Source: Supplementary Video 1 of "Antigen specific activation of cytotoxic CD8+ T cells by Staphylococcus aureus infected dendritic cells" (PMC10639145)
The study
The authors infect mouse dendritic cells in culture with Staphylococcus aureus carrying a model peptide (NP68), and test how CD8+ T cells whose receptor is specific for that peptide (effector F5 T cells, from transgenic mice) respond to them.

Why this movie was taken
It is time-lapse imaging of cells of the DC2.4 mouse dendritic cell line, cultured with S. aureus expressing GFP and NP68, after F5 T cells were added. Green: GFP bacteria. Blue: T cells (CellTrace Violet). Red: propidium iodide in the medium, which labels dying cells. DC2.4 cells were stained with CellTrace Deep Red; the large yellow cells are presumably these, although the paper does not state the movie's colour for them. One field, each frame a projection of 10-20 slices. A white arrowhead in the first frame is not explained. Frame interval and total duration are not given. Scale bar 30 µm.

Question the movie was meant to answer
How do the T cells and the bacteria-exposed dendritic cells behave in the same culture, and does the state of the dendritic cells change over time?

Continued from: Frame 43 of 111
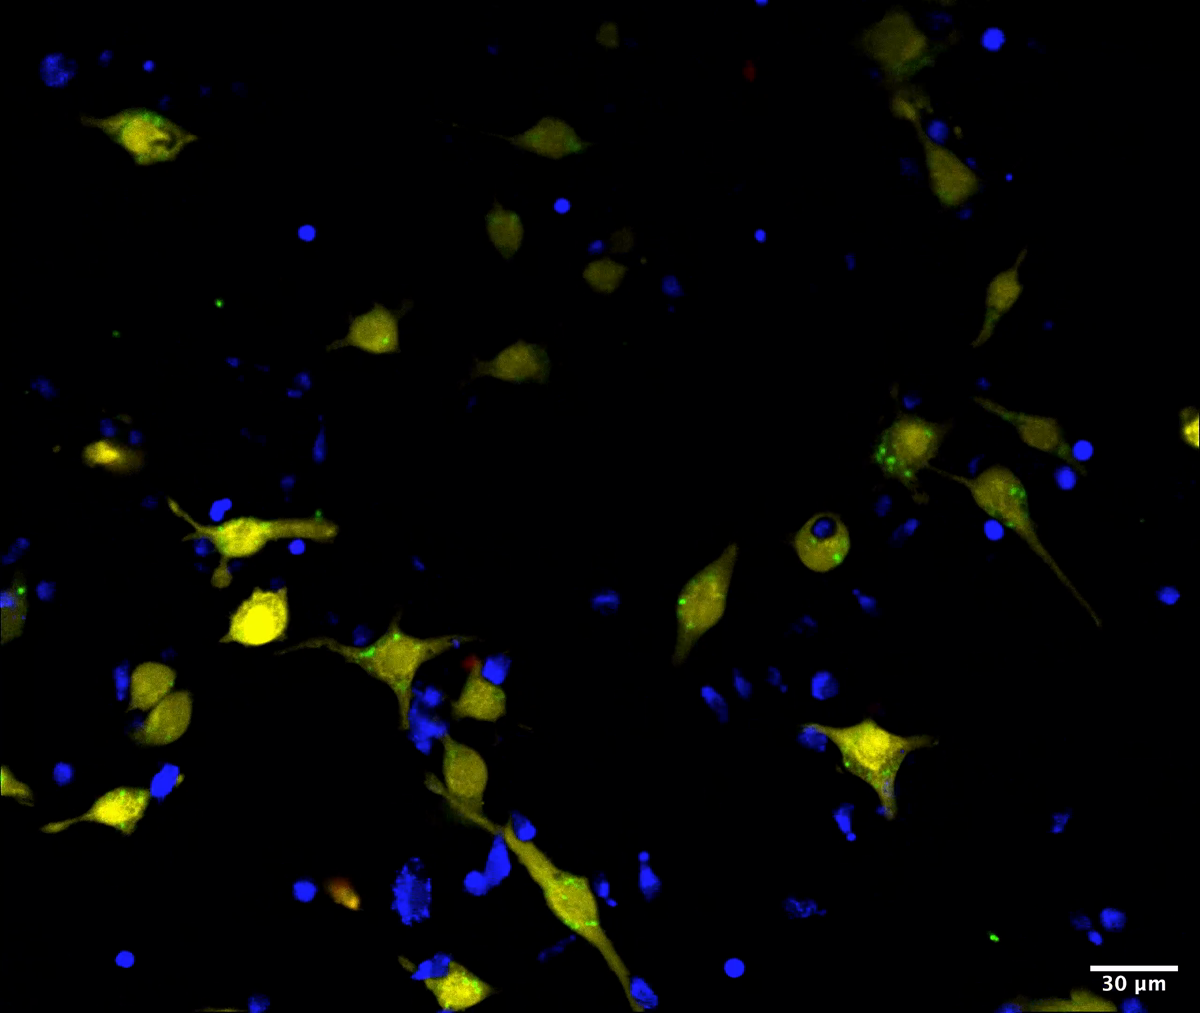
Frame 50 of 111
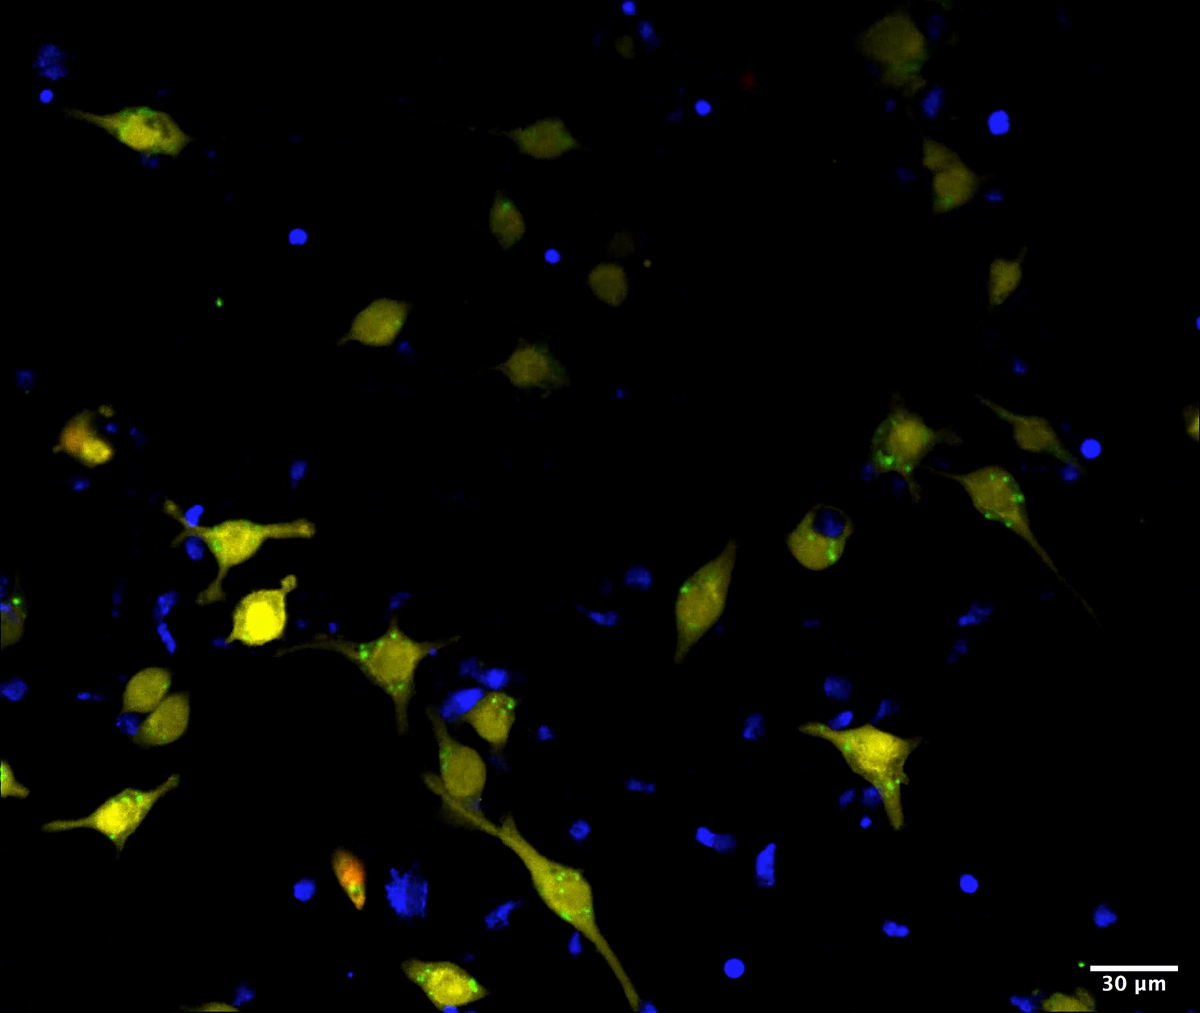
The notched dendritic cell is probably now losing its membrane barrier. From frame 44 its upper part takes on a warm propidium signal that persists through frame 50, while the rest keeps its tracer, in a lumpy body with small fragments and T cells nearby. Its long T-cell contact makes cytotoxic killing plausible, but bacterial toxins could do the same, and dye only in one part could also mean overlap with a dying body.

The arrowed cell's corpse takes up or reveals more dye: its propidium signal jumps at frame 45 and again at 49 to 50. Its tracer, outline and GFP puncta strengthen with it, so part of this is probably the body shifting into the imaged depth, though the dye's share also edges up.

Contact alone still does not predict death. The far-left target shows its upper process whole again from frame 45, is free of T cells by frame 49 and excludes the dye. The suspect cell keeps T cells on its flank, yet the propidium spot at its tip disappears, as expected of debris rather than a dying nucleus.

The ring-shaped cell's cavity opens toward its upper edge again, so I made too much of its closing; deep indentation is as likely as engulfment. The rounded bacteria-rich cell re-extends processes, so its rounding was reversible.

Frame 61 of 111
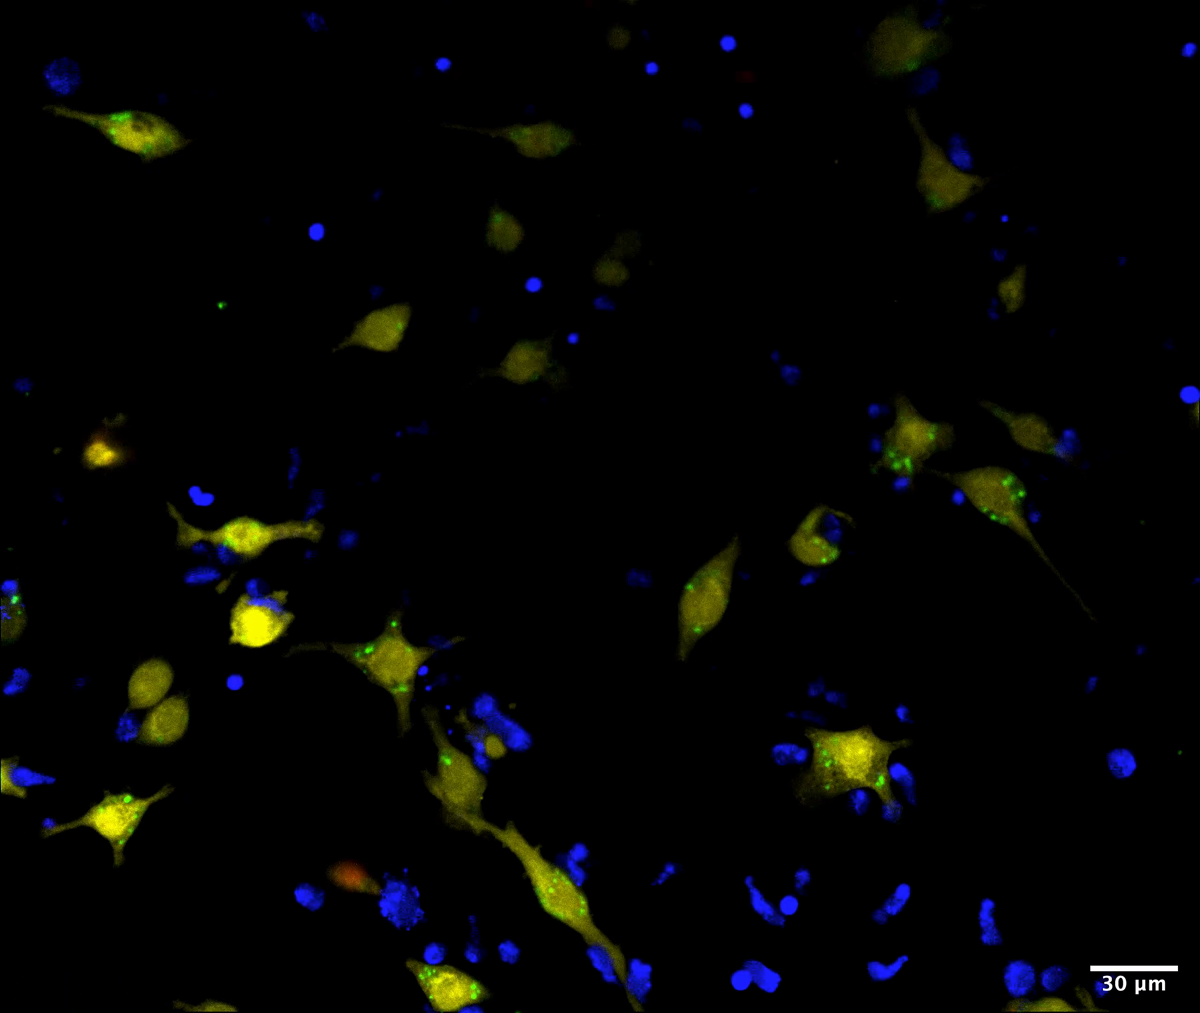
The suspect dendritic cell right of the branched one is shrinking out of view under its T cells. It loses its corners and visible GFP puncta by frame 55, and by frame 61 its projected area is less than a third of that at frame 50: a tiny round body with faint fragments beside it, while large T cells stay pressed around it. Shrinkage without propidium uptake would fit granzyme-driven apoptosis, in which the membrane can hold until late. T cells pushing the body out of the imaged depth would look much the same, so its death is not established.

The notched cell also contracts to a compact remnant with small fragments, supporting death although its propidium signal does not spread. The arrowed cell's corpse stays bright in dye and tracer to about frame 57, then dims by frame 61 with its GFP puncta gone from view. The dye's share of its signal keeps climbing, as expected of a cell that has lost its membrane barrier, while the overall brightness probably follows its depth.

Other targets still function: the three-cornered cell, ringed by T cells, bulges at one side from about frame 55 and spreads it into a thin lamella by frame 59. T cells move onto the rounded bright cell above the paired bodies from frame 57, without lysis. The ring-shaped cell opens further, favouring deep indentation.

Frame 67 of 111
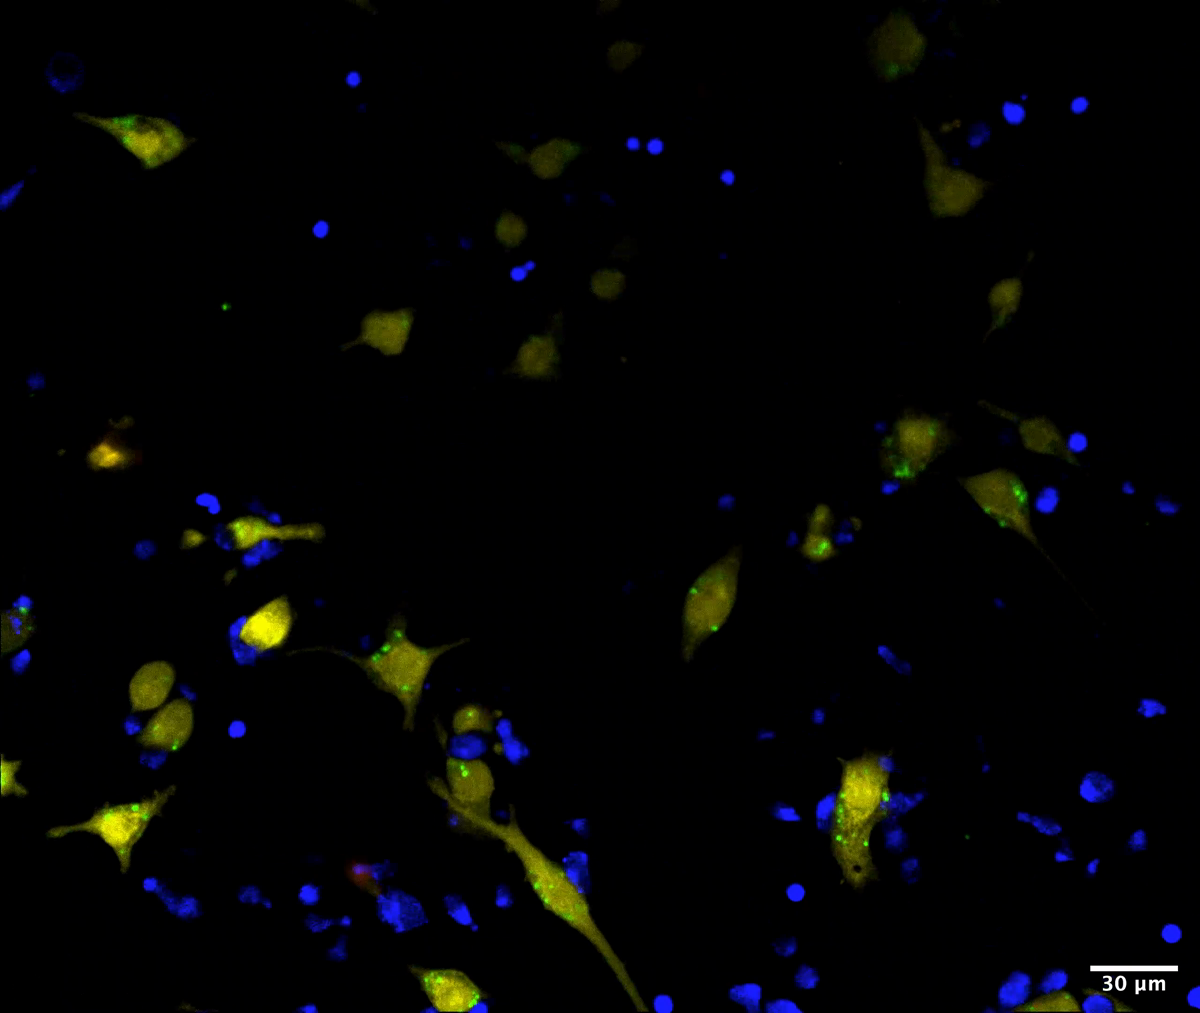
Dendritic cells in the same culture are now diverging: one migrates while others seem to be breaking up, or dropping out of view, beside T cells. The three-cornered cell pushes its ruffled lamella downward from frame 62 to 66; by frame 67 its side corners are gone and its body has lengthened along that axis. This polarised advance, with T cells on its flanks, indicates working actin and myosin and no lysis.

The suspect cell dwindles to specks among T cells by frames 64 to 66. At frame 67 a rounded, bacteria-bearing body without dye sits close by, with small fragments still beside it. It is probably the same cell back in the imaged depth, which weakens the case for its death, though a neighbour moving in is possible.

The ring-shaped cell keeps its cavity through frame 66, then becomes a small two-lobed body with fragments, its T-cell signal now outside. The bright two-ended cell above the rounded one loses its left process, leaving a separate piece as T cells crowd that end. Neither takes up propidium iodide, so apoptosis, mechanical breakage or reversible retraction all remain possible. The rounded bright cell becomes a smooth oval as its T cells shift to its side.

The arrowed cell's corpse brightens at frames 63 to 65, then fades to 67, more like movement through depth than steady breakdown. Most abrupt changes fall between frames 66 and 67, where nearly everything jumps, so more time probably passed and their speed is unknown.

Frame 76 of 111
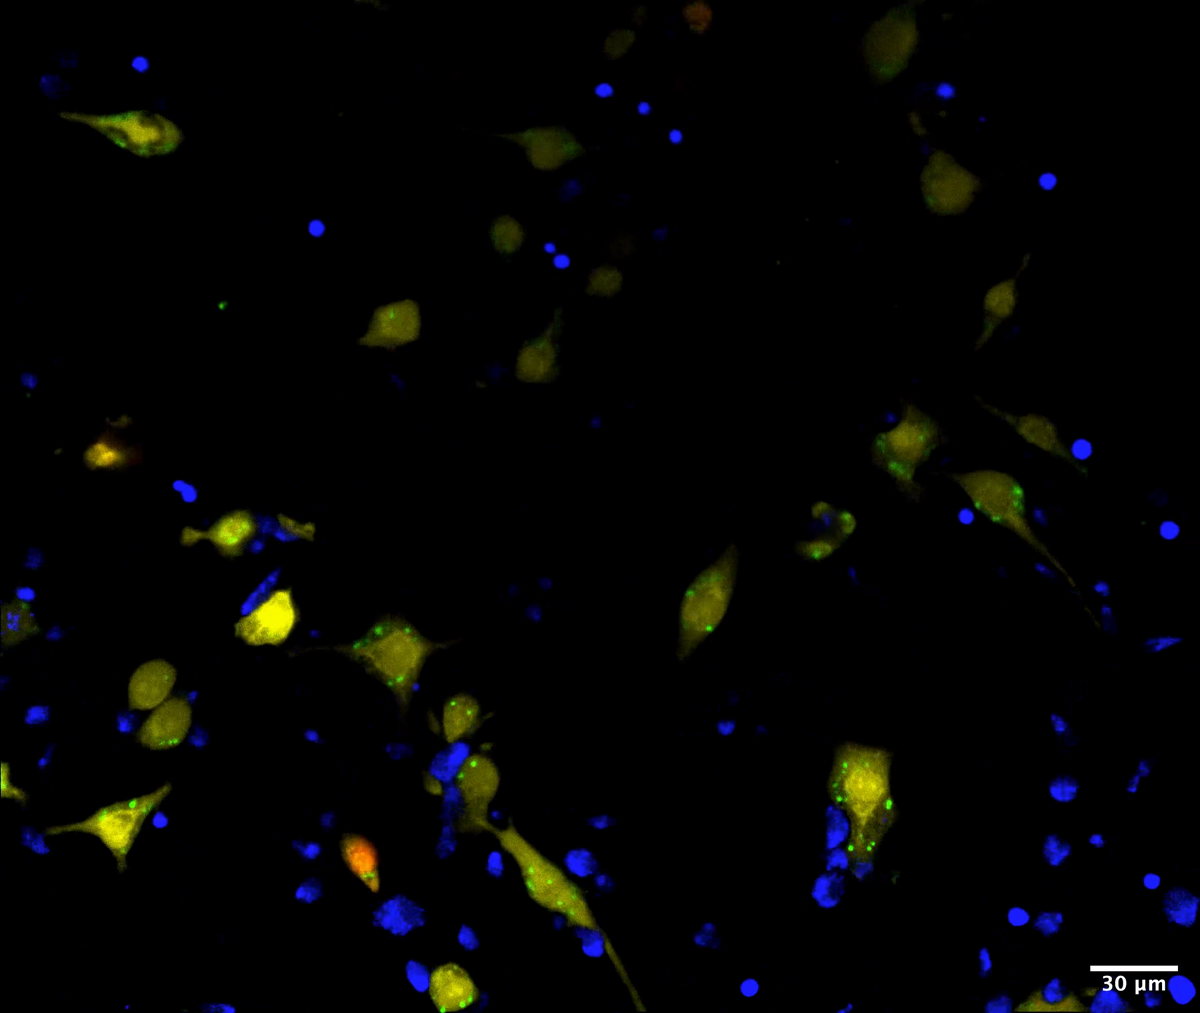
The arrowed dendritic cell's corpse comes back into view beside the large T-cell clump near the lower spindle. Its propidium signal wavers from frame 67 to 73, bright in one frame and faint in the next, then strengthens to frame 76. Its tracer and GFP puncta return with it, which dye entry alone would not explain, so the body is probably rocking through the imaged depth. It lies where the arrowed cell has been since it shrank, so this is not a new death.

The two-ended cell's left process reconnects by frame 69, so it had thinned or been hidden rather than lost. Its right process instead separates by frame 74, with T cells in the gap. Traction, local apoptotic breakup or simple retraction could each do this, and a T cell lying over a thin link could also hide it; the body excludes propidium iodide.

The rounded bright cell regains corners while its T cells move to the opposite side, so it still works. The three-cornered cell withdraws its advancing end into a tail bordered by T cells, so that migration did not last. The body that emerged where the suspect cell had dwindled is larger, by over half since frame 67, and carries GFP puncta without dye entry, so a living cell returning into depth now fits better than apoptosis.

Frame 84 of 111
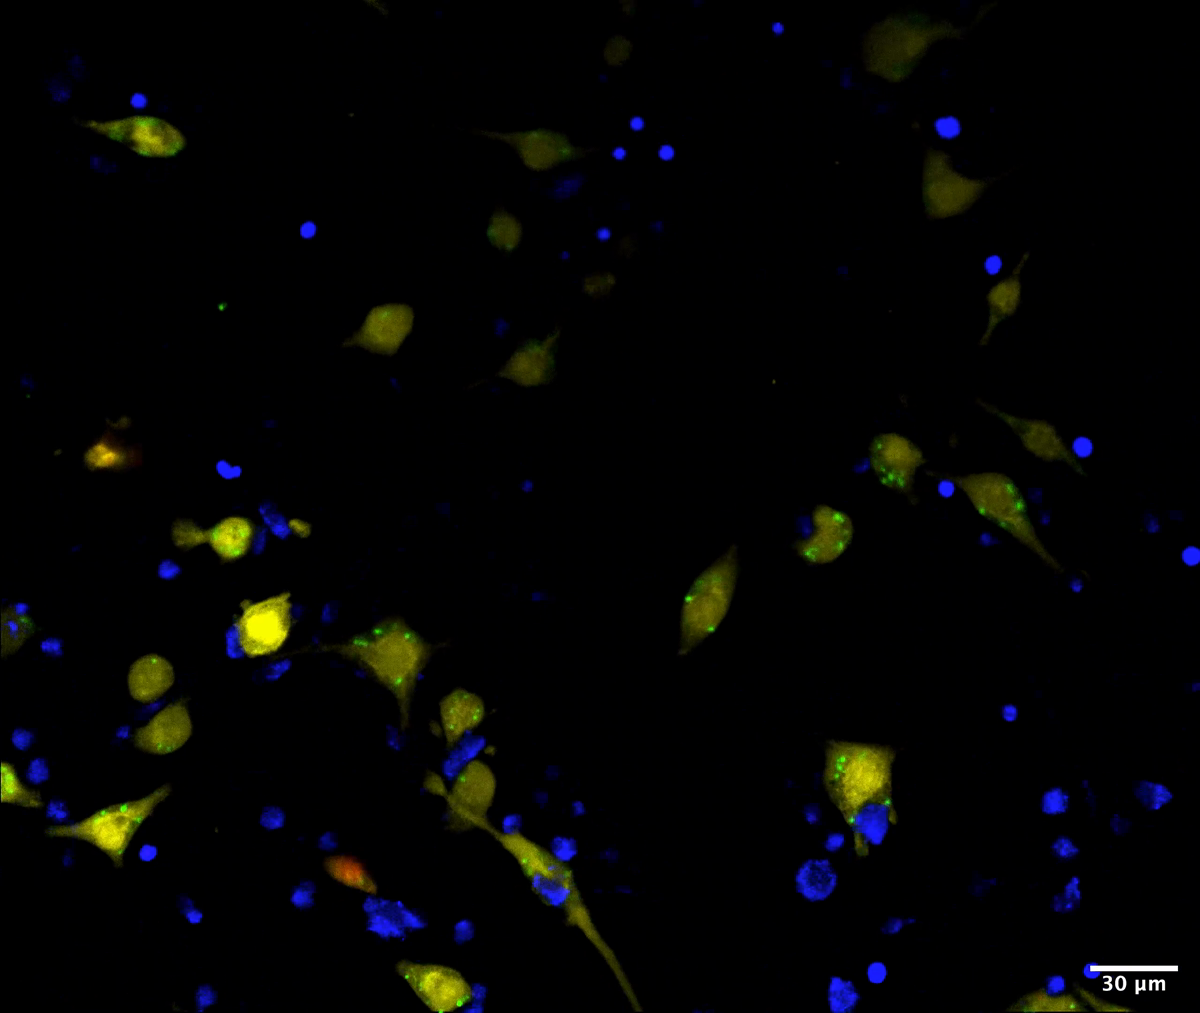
Dendritic cells that seemed to be breaking up are recovering their form, so deformation beside T cells is still not a reliable sign of death. The ring-shaped cell's lobes merge from about frame 79 into a thick, bacteria-bearing crescent by frame 84, with T-cell signal at its notch; this corrects my suggestion that it was fragmenting and favours reversible indentation. Its bacteria-rich neighbour draws in its processes and rounds again, while the cell below the large T-cell clump elongates.

F5 T cells keep probing: one enters the gap between the paired bodies by frame 79, which then sit further apart, probably wedged open. Others shift around the rounded bright cell, and by frame 83 one lies over the narrowing spindle. The two-ended cell's right piece is bridged to the body again at frame 78, then separates and shrinks beside T cells from frame 80; the main body excludes propidium iodide.

The propidium-positive corpse of the arrowed cell dims from frame 79 to 81, then brightens again. Membrane failure does not reverse so readily in a dying cell, so movement through the imaged depth is likelier.

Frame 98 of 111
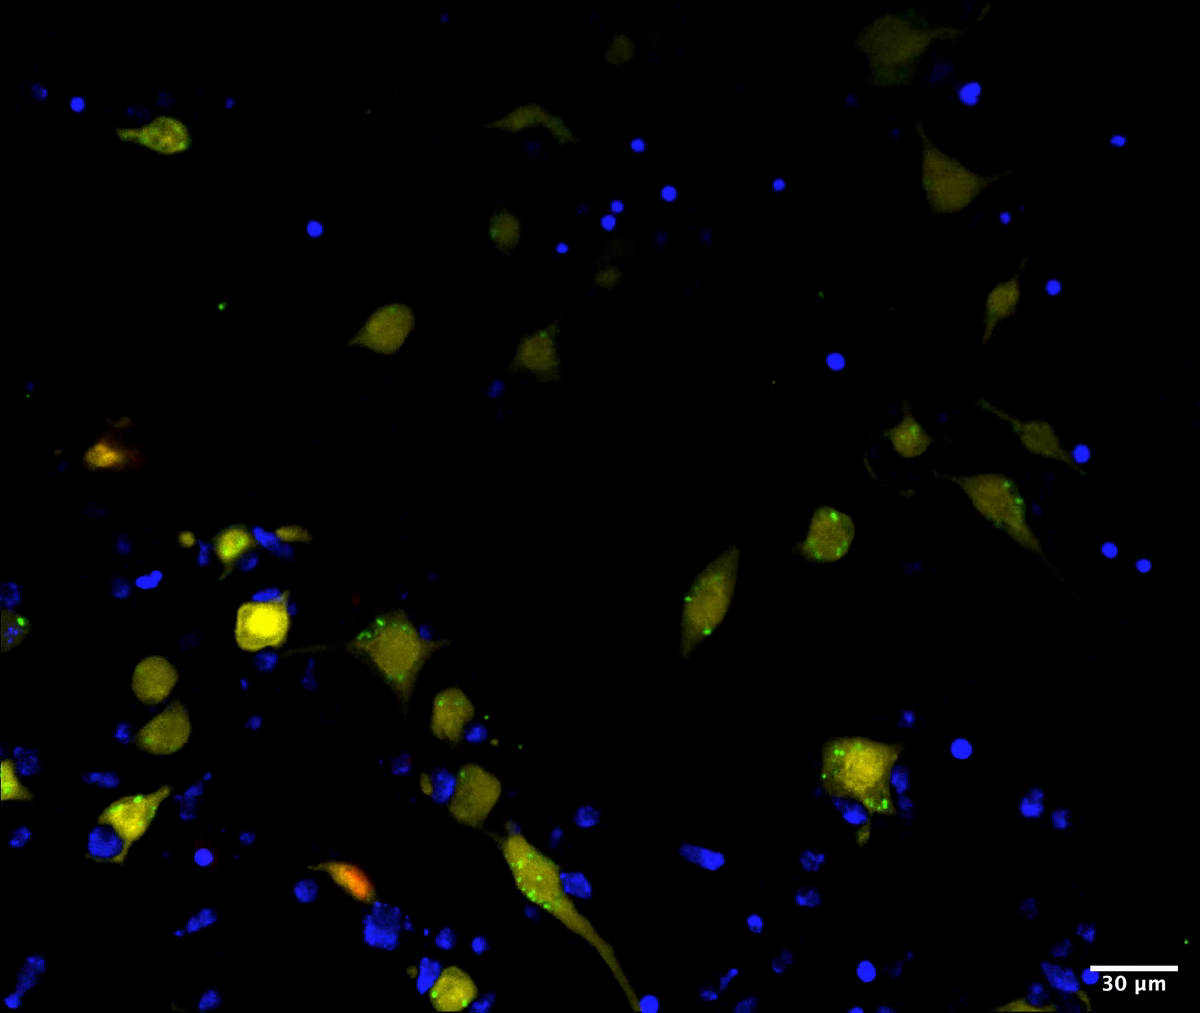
T cells now converge on two bacteria-bearing dendritic cells whose processes shrink or separate, without membrane failure. On the far-left target, a T cell settles at one corner from frame 91. That process then disappears, and by frame 96 the body is compact, with a second, elongated T cell at its other end. By frame 98 the dendritic cell has regained its upper process and curves around the first T cell, so its cytoskeleton still responds.

The two-ended cell regains its right process by about frame 93, correcting the impression of lasting loss. T cells then crowd its body, which shrinks as both ends become separate pieces by frame 98. Traction or early apoptosis is possible, but its earlier reconnection argues for caution.

The crescent-shaped cell fills in, consistent with reversible indentation. Its bacteria-rich neighbour hollows into a thin band by frame 91, then becomes a small angular body beside a faint strand, without dye entry or an obvious T cell in the hollow. The propidium-positive body lengthens and tapers, perhaps through passive movement by adjacent T cells.

